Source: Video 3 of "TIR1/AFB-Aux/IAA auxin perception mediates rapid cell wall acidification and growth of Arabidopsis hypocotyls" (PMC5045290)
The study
The authors use three-day-old dark-grown (etiolated) Arabidopsis thaliana seedlings to ask how the hormone auxin is perceived and how cell wall pH and growth are controlled in the hypocotyl. Much of the work uses decapitated hypocotyl segments; other experiments use intact seedlings turned relative to gravity.

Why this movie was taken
It shows intact wild-type (Col-0) seedlings, without decapitation or added auxin, as a reference for the gravity experiments. Seedlings are rotated by 90 degrees at the start of the movie. Seeds were placed at the edge of the agar, so that roots lie on agar and hypocotyls grow in air. Imaging is in darkness with infrared light (850 nm LEDs) and a camera; there is no fluorescent marker, and the image is greyscale. Single panel with several seedlings; parts are not labelled. The printed clock (hh:mm) runs from 00:00 to 26:20, about 20 min per frame over 80 frames. No scale bar is given.

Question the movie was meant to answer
How do the direction, shape and length of the hypocotyls change over time after the rotation, and how soon is any change visible?

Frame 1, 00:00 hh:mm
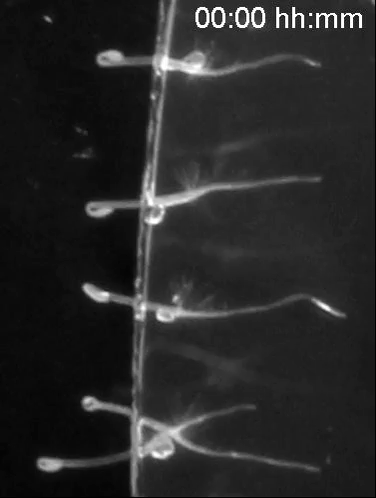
Five etiolated seedlings have just been turned on their sides, so their growth axes, previously close to vertical, now lie across gravity. Each hypocotyl projects past the agar edge into air, ending in cotyledons still folded at the apical hook, the dark-grown form that shields the shoot meristem. The roots run the opposite way along the agar, with root hairs fanning out near the root-hypocotyl junction and empty seed coats still lying beside several seedlings.

A dark-grown hypocotyl lengthens almost entirely by cell expansion, so it can bend only if cells on its two flanks elongate at different rates. From other work, starch-filled amyloplasts in the endodermis sediment after reorientation, PIN auxin carriers are redistributed, and auxin accumulates on the new lower side. There it promotes proton pumping and wall loosening, so the lower flank outgrows the upper and the shoot turns up; in roots, the same hormone inhibits elongation. None of these molecules is visible here; the movie reports only the resulting growth.

At time zero the hypocotyls are short, nearly straight and roughly horizontal, with no consistent upward bend. Their slight tilts and the wavy roots must reflect growth before rotation, so each seedling serves as its own baseline.

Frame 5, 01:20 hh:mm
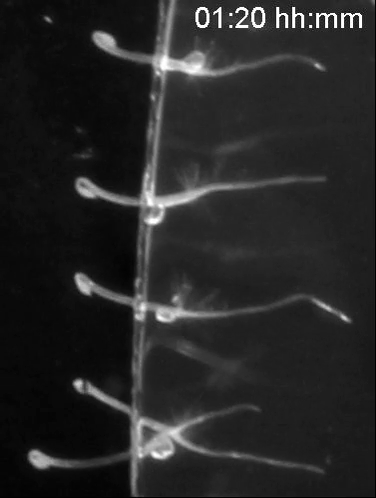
The hypocotyls have begun negative gravitropism: their lower flanks are now elongating faster than their upper ones. At 00:20 their direction has hardly changed, except perhaps a slight rise in the fourth. Between 00:20 and 00:40 all five apices lift, most in the second and least in the third. By 01:20 the stem below the hook has turned upward by 20 to 30 degrees in the first, second and fourth, and by about 10 degrees in the third and the lowest. That shared direction argues against circumnutation, which would not be expected to be in step across seedlings. The visible lag is therefore about 20 to 40 minutes at this sampling, and probably covers gravity sensing, auxin redistribution and the start of wall loosening.

The bend is a smooth arc along the aerial hypocotyl, while tissue at the agar edge largely keeps its direction, so many cells along the free part contribute. The hypocotyls also lengthen, meaning growth has been redistributed rather than stopped. The hooks stay closed, so their own growth asymmetry persists alongside the new one.

Root gravitropism starts in the same interval. The tips of the first, second, third and lower crossing roots have each turned down by roughly 10 to 15 degrees as they extend, so the roots do not lag far behind the shoots.

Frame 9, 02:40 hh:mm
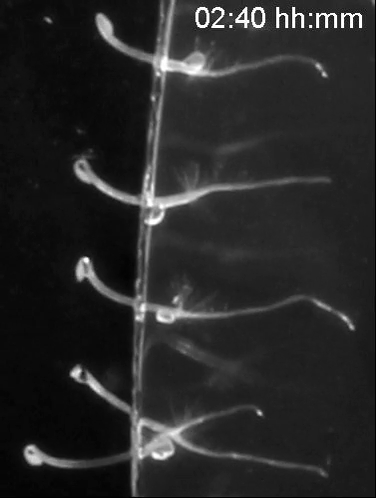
The lower flanks of the hypocotyls keep outgrowing the upper ones, so the gravitropic bend deepens steadily from frame to frame. The third now turns fastest: its stem below the hook rises from about 30 to 55 degrees above horizontal, making up for its slow start. Since rotation the first four hypocotyls have each turned upward by roughly 35 to 45 degrees, so their responses are alike in size. Only the lowest lags, with less than 20 degrees; it also started from a downward slope at the agar edge, so it has farther to go. The hypocotyls lengthen modestly as they curve, as expected if the auxin and wall-loosening asymmetry is still in place. Curvature remains spread along the free hypocotyl, and none has overshot vertical.

The hooks stay closed and are carried round by the bending stem; in the third seedling the folded cotyledons now hang down beside it.

Root gravitropism is now plain: the tips of the first and third roots and both crossing roots turn downward, while the second is only just below horizontal. Their bends lie close to the tip, probably in the elongation zone, whereas older root keeps its shape because it has stopped elongating.

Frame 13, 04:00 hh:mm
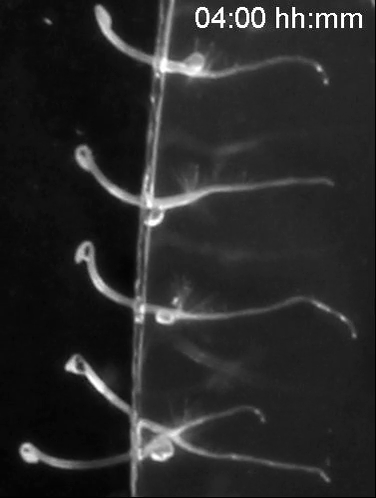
The lower flanks still outgrow the upper ones, but the seedlings are now at different stages of gravitropism. The third is furthest along: its stem just below the hook stands about 73 degrees above horizontal, leaving the strongest curve in the older stem between there and the agar. The first two hypocotyls steepen gradually, to a little over 50 degrees. The fourth is about as steep as they are because it turned early, but it now adds only about 5 degrees and stays fairly straight. The lowest rises only slightly.

Bending follows elongation, as it should if curvature is made only by unequal growth. Since rotation the lowest has gained little more than half the new length of each of the upper three, which explains part of its weak bend. It also turns less for each unit of new length, so its flank-to-flank growth difference is probably smaller too. In the third seedling, the upright part should now receive little gravity stimulus, so growth there may be evening out, though flank growth is not measured here.

The hooks remain closed.

Root gravitropism spreads further: the first root's tip now points steeply down, the short crossing root's bend sharpens, and the second root, slowest so far, has clearly begun to turn. Each bend stays near the tip, as expected if only the elongation zone can respond.

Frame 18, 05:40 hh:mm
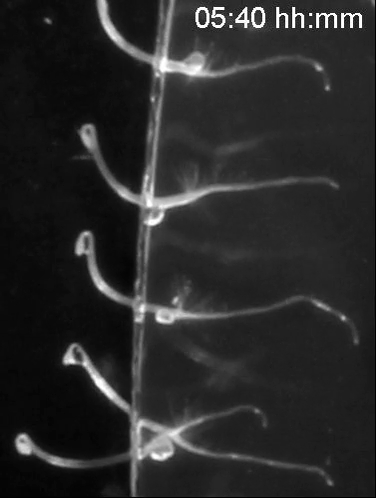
The first and second hypocotyls are now the ones reorienting most. Their lower flanks keep outgrowing the upper: the second swings from about 50 to 65 degrees above horizontal, and the visible stem of the first turns at least as far before its hook grows out of view. The second's upper part is straightening, leaving the strongest curvature nearer the agar, as the third seedling did earlier. The third itself adds height with only a few degrees more turning, which supports the earlier guess that flank growth evens out once the stem is steep. In other three-day-old etiolated seedlings, bending ends when auxin feedback relocates PIN3 and auxin becomes symmetric again, but that was seen only after about 18 hours (PMC6618169). A weaker gravity stimulus in the steep stem, or autostraightening, is therefore the likelier early cause; neither is tested here.

The fourth lengthens obliquely with only slight steepening. The lowest, which had been lifting slowly from the start, now turns by about 10 degrees more, so its response is weak but continuous.

The visible hooks stay closed. The first and short crossing root tips now point down, the third is close to it, and the second still lags.

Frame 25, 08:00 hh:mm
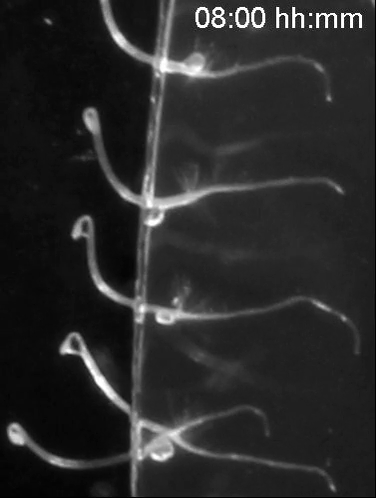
The upper hypocotyls are moving from bending to upward elongation. The second has swung its stem below the hook from about 65 to 72 degrees above horizontal, following the third, which stands near 80 degrees and keeps gaining height. The first, still cut off at the top, hardly turns any more in its visible lower part. The bends of the second and third now stay close to the agar while new length appears above them. Probably the basal cells are nearly finished expanding and preserve the curve; in other dark-grown *Arabidopsis* hypocotyls, elongation moves toward the apex with age.

The lowest hypocotyl keeps lengthening outward while its apical part rises to about 35 degrees, continuing its slow response. The fourth steepens slightly as it grows, to a little over 60 degrees, so flank growth is still weakly unequal there.

The visible hooks show no clear opening. The first, third and short crossing roots extend downward with little further turning, while the second root finally angles down clearly, so gravity responses finish at different times in roots too.

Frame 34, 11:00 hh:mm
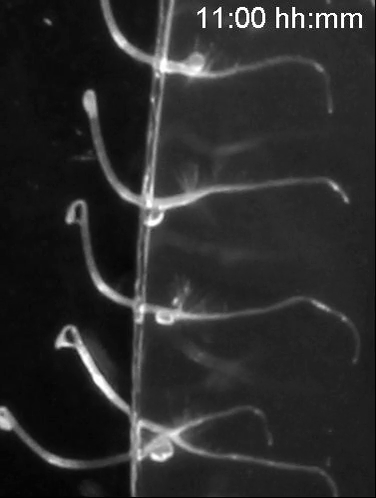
Flank growth is now nearly even in most hypocotyls, so elongation mainly carries the apex along its existing direction. The second hypocotyl gains height along a steep upper stem, now within about 12 degrees of vertical, with its curve retained near the agar. The third also lengthens, but its upper stem drifts gradually outward, a few degrees back from vertical. That small reversal would require the former upper flank to grow slightly faster for a time. It fits the autostraightening known from other shoots (PMC10352312), though slow nutation could look the same.

The fourth hypocotyl lengthens obliquely at a little over 60 degrees with almost no further steepening, although it turned about as fast as the others at first. Its bending therefore stalls before it is upright. Straightening could oppose gravity here, but a faint mirror image of the stem has been closing on it, so it probably leans toward a dish surface: contact, or movement in depth, could also hide or block the turn. The lowest also extends obliquely upward, still steepening slowly, its hook now reaching the image edge.

The visible hooks remain closed. The second root steepens further, and the lower crossing root turns down and leaves view. The third root's tip angles past vertical by about 20 degrees, a small overshoot, while the first simply extends downward.

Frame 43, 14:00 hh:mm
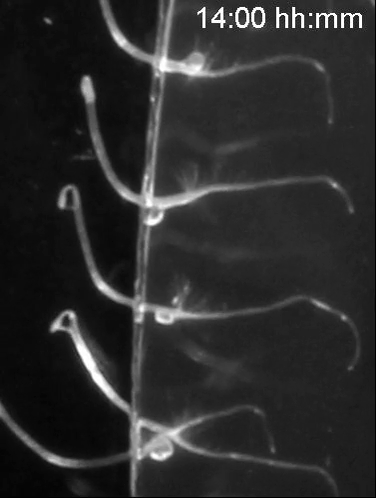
Growth in the hypocotyls is now mainly upward elongation, with only small corrections of angle. The second gains height along its steep upper stem, while the curves near the agar barely change. This supports older basal tissue having nearly stopped expanding, with new length added above.

The third hypocotyl also lengthens, but its upper stem leans steadily farther outward and the tissue just above the bend uncurls. Its former upper flank must therefore still be growing slightly faster. This flattening of an existing curve favours autostraightening, although half of a slow nutation remains possible. Gravity sensing should oppose the lean, but no return is visible yet. The fourth keeps lengthening at much the same oblique angle, turning by a few degrees at most, and its mirror image now meets the stem, so contact with a dish surface is a likely constraint. The lowest extends obliquely out of view.

The third and fourth hooks stay closed. The first root lengthens downward and the second steepens; the third curls farther past vertical, so its overshoot is uncorrected.

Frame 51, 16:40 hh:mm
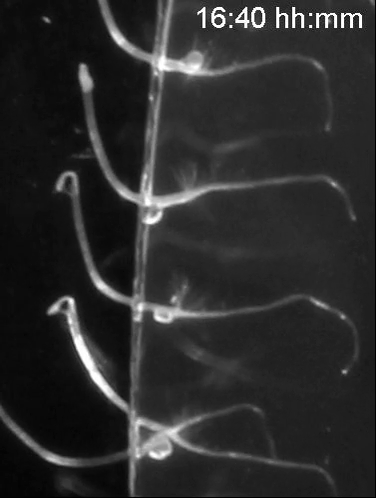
The young stem tissue just below the hook is now making most of the directional corrections, while older tissue lower down largely keeps its shape. The fourth hypocotyl shows this best: its turn resumes, and the stem close below the hook steepens by about 20 degrees, to within 10 degrees of vertical, above a lower part that stays oblique. Gravity sensitivity was therefore not lost during the stall. Either its flank difference had been low or opposed, or the older stem was held against a dish surface and only the new tissue above is free to bend.

The third hypocotyl stops leaning farther out, and the new length under its hook points slightly closer to vertical. Gravity sensing probably now opposes the lean I noted earlier, although the return phase of a slow nutation would look similar. The second hypocotyl simply gains height.

The third and fourth hooks remain bent, but their cotyledons angle outward a little more. Early hook relaxation is possible, though rotation of the stem or apex could also cause it.

The first and second roots extend slowly downward. The short crossing root grows down until, at about 15:40, its tip meets the lower crossing root and is lost against it. The third continues curling past vertical, so its overshoot is still uncorrected.

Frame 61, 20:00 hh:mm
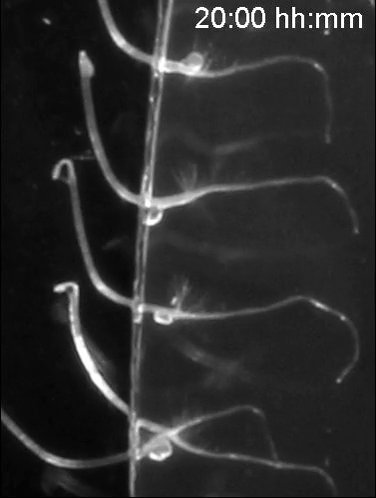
The fourth hypocotyl is completing its delayed gravitropic turn: the stem just below the hook goes from steep to slightly past vertical, leaning several degrees toward the agar, while the older stem nearer the agar stays oblique. This strengthens the view that the youngest elongating tissue makes the late correction, probably through a residual flank-growth difference. The mirror image of the head now separates from the stem again, so the free apex probably grows away from the dish surface; release from contact may have helped the turn. A full day-scale response is therefore possible even after a long stall.

The second hypocotyl adds height at an almost unchanged angle, and the third lengthens with its slight outward lean largely uncorrected. The return toward vertical I suggested for the third is therefore weak at most; gravity sensing and straightening may be nearly balanced.

The fourth hook has unfolded, in projection, to not far from a right angle. The stem's own rotation explains only part of that change, so slight opening or a twist of the apex is likely; the third hook remains strongly folded.

The first and second roots extend downward. The third lengthens along a slant past vertical, its overshoot largely uncorrected.

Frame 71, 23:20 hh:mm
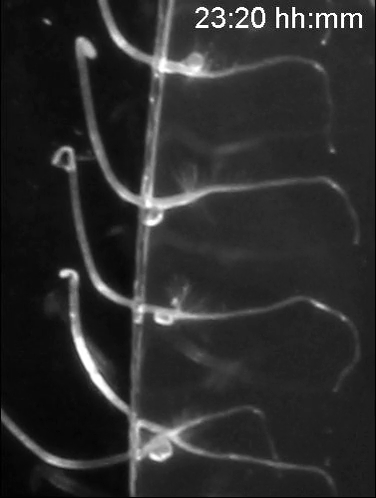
The hypocotyls are now mostly elongating rather than reorienting: the second, third and fourth apices each rise by a similar amount while the curves near the agar stay fixed. Cells in the upper stem are therefore probably still expanding about a day after rotation, with nearly balanced flanks. The fourth's young stem, which had tipped slightly past vertical, comes back by a few degrees, a small overshoot being corrected by gravity sensing, straightening or both. The second and third keep a slight outward lean.

The clearest changes are at the apices. The second's cotyledons swing into view to point inward and down, and the fourth's side arm shortens. The third's hook arm stays strongly bent but swings a few degrees outward from the stem. Nutation or twisting of the apex could explain these different changes, partly through foreshortening. Slow opening is also possible: in other seedlings the hook begins to open in darkness at roughly 90 hours (PMC6678082), an age these may be approaching.

The first and second roots extend downward. The short crossing root's tip reappears beyond the lower crossing root, so the meeting did not stop it. The third root's newest tip points slightly closer to vertical, a first hint that its overshoot is being corrected.

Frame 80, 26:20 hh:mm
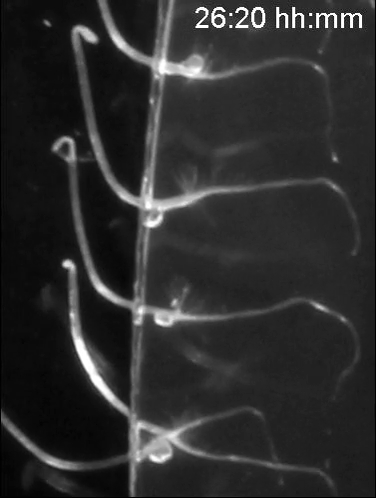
The hypocotyls end the movie still elongating upright, their gravitropic turn essentially complete. The second, third and fourth apices each rise by a similar small amount while the curves near the agar stay fixed, so the upper stem is still expanding with almost balanced flanks. The fourth's young stem settles at vertical. The second gains a slight extra outward lean, probably nutation or a small residual flank difference.

The apices change gradually and in different ways: the second's cotyledon-bearing arm extends farther inward, while the fourth's shortens to a stub. A hook swinging around the stem axis would lengthen or foreshorten in projection like this, so rotation explains the pair better than opening or closing. The third stays folded well beyond a right angle, though its arm has swung a little farther out; slow opening in darkness cannot be excluded there.

The third root's newest tip runs nearer to vertical, strengthening the case that gravity sensing is correcting its overshoot. The second root's tip now slants past vertical; the first and short crossing roots extend downward.

Overall, bending was visible within about 20 to 40 minutes, but reorientation took from several hours to nearly a day, depending on the seedling.

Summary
Dark-grown hypocotyls lengthen mainly by cell expansion, so they turn when one flank expands faster than the other. In other work, sedimenting amyloplasts and redirected auxin speed growth of the lower flank in shoots (PMC6618169) and inhibit it in roots; here only the resulting growth is visible. After rotation, all five hypocotyl apices had lifted by 00:40. By 02:40 the first four had each turned by about 35 to 45 degrees, the lowest by less than 20. The stem below the hook reached about 70 degrees above horizontal near 04:00 in the third and 08:00 in the second. The fourth turned early, stalled at a little over 60 degrees from about 08:00 to 14:00, then finished by 20:00 with a slight overshoot. The lowest rose slowly throughout until it left view. Bending then gave way to elongation with nearly balanced flanks. New length appeared above basal curves that changed little, probably because older cells had nearly stopped expanding. The third stem's outward drift between 08:00 and 14:00 fits autostraightening or slow nutation. Root tips began to turn down by 01:20, plainly by 02:40. Hooks stayed bent, but in projection the third and fourth became less folded, which could be slow opening or twisting of the apex.

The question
The movie answers clearly for direction and shape, and partly for length. At 00:00 the hypocotyls are short and nearly horizontal. Direction hardly changes by 00:20, but all five apices have risen by 00:40, giving a visible lag of about 20 to 40 minutes; sensing may begin earlier. Smooth arcs at 04:00 become a basal curve with a steep upper stem by 11:00 in the second and third seedlings, and by 20:00 in the fourth. The second to fourth free hypocotyls lengthen roughly three- to fourfold by 26:20, and elongation is slower in the second half, by about 40 percent in the third. Without a scale bar or complete views of the first and lowest, absolute rates stay unknown. Unrotated controls are also absent.

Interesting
1. The fourth hypocotyl turns as fast as the others at first, stalls obliquely for about six hours while still growing, and finishes only near 20:00. The stall is clear; its cause is a guess. A faint mirror image closes on the stem before the stall ends and separates at the apex afterwards, so contact with the dish, or bending in depth, is plausible; weak auxin asymmetry or stronger straightening are alternatives. Seedlings grown clear of any surface, viewed by two cameras with an auxin reporter, would test this.

2. The apices of the second and fourth seedlings change projection in different ways late on: one cotyledon-bearing arm extends toward the agar while the other shortens to a stub. Rotation about the stem axis is moderately likely, but hook opening could contribute, since hooks also open in darkness with age (PMC6678082). Two-camera imaging with surface marks would separate them, and unrotated seedlings would show whether reorientation matters.

3. The third root passes vertical by 11:00, curls further until roughly 16:00 to 18:00, and corrects only partly by 26:20. The overshoot is clear, but delayed gravity feedback, contact with the agar or root waving could explain it. Tip tracking on agar of different stiffness, with an auxin reporter, would help.

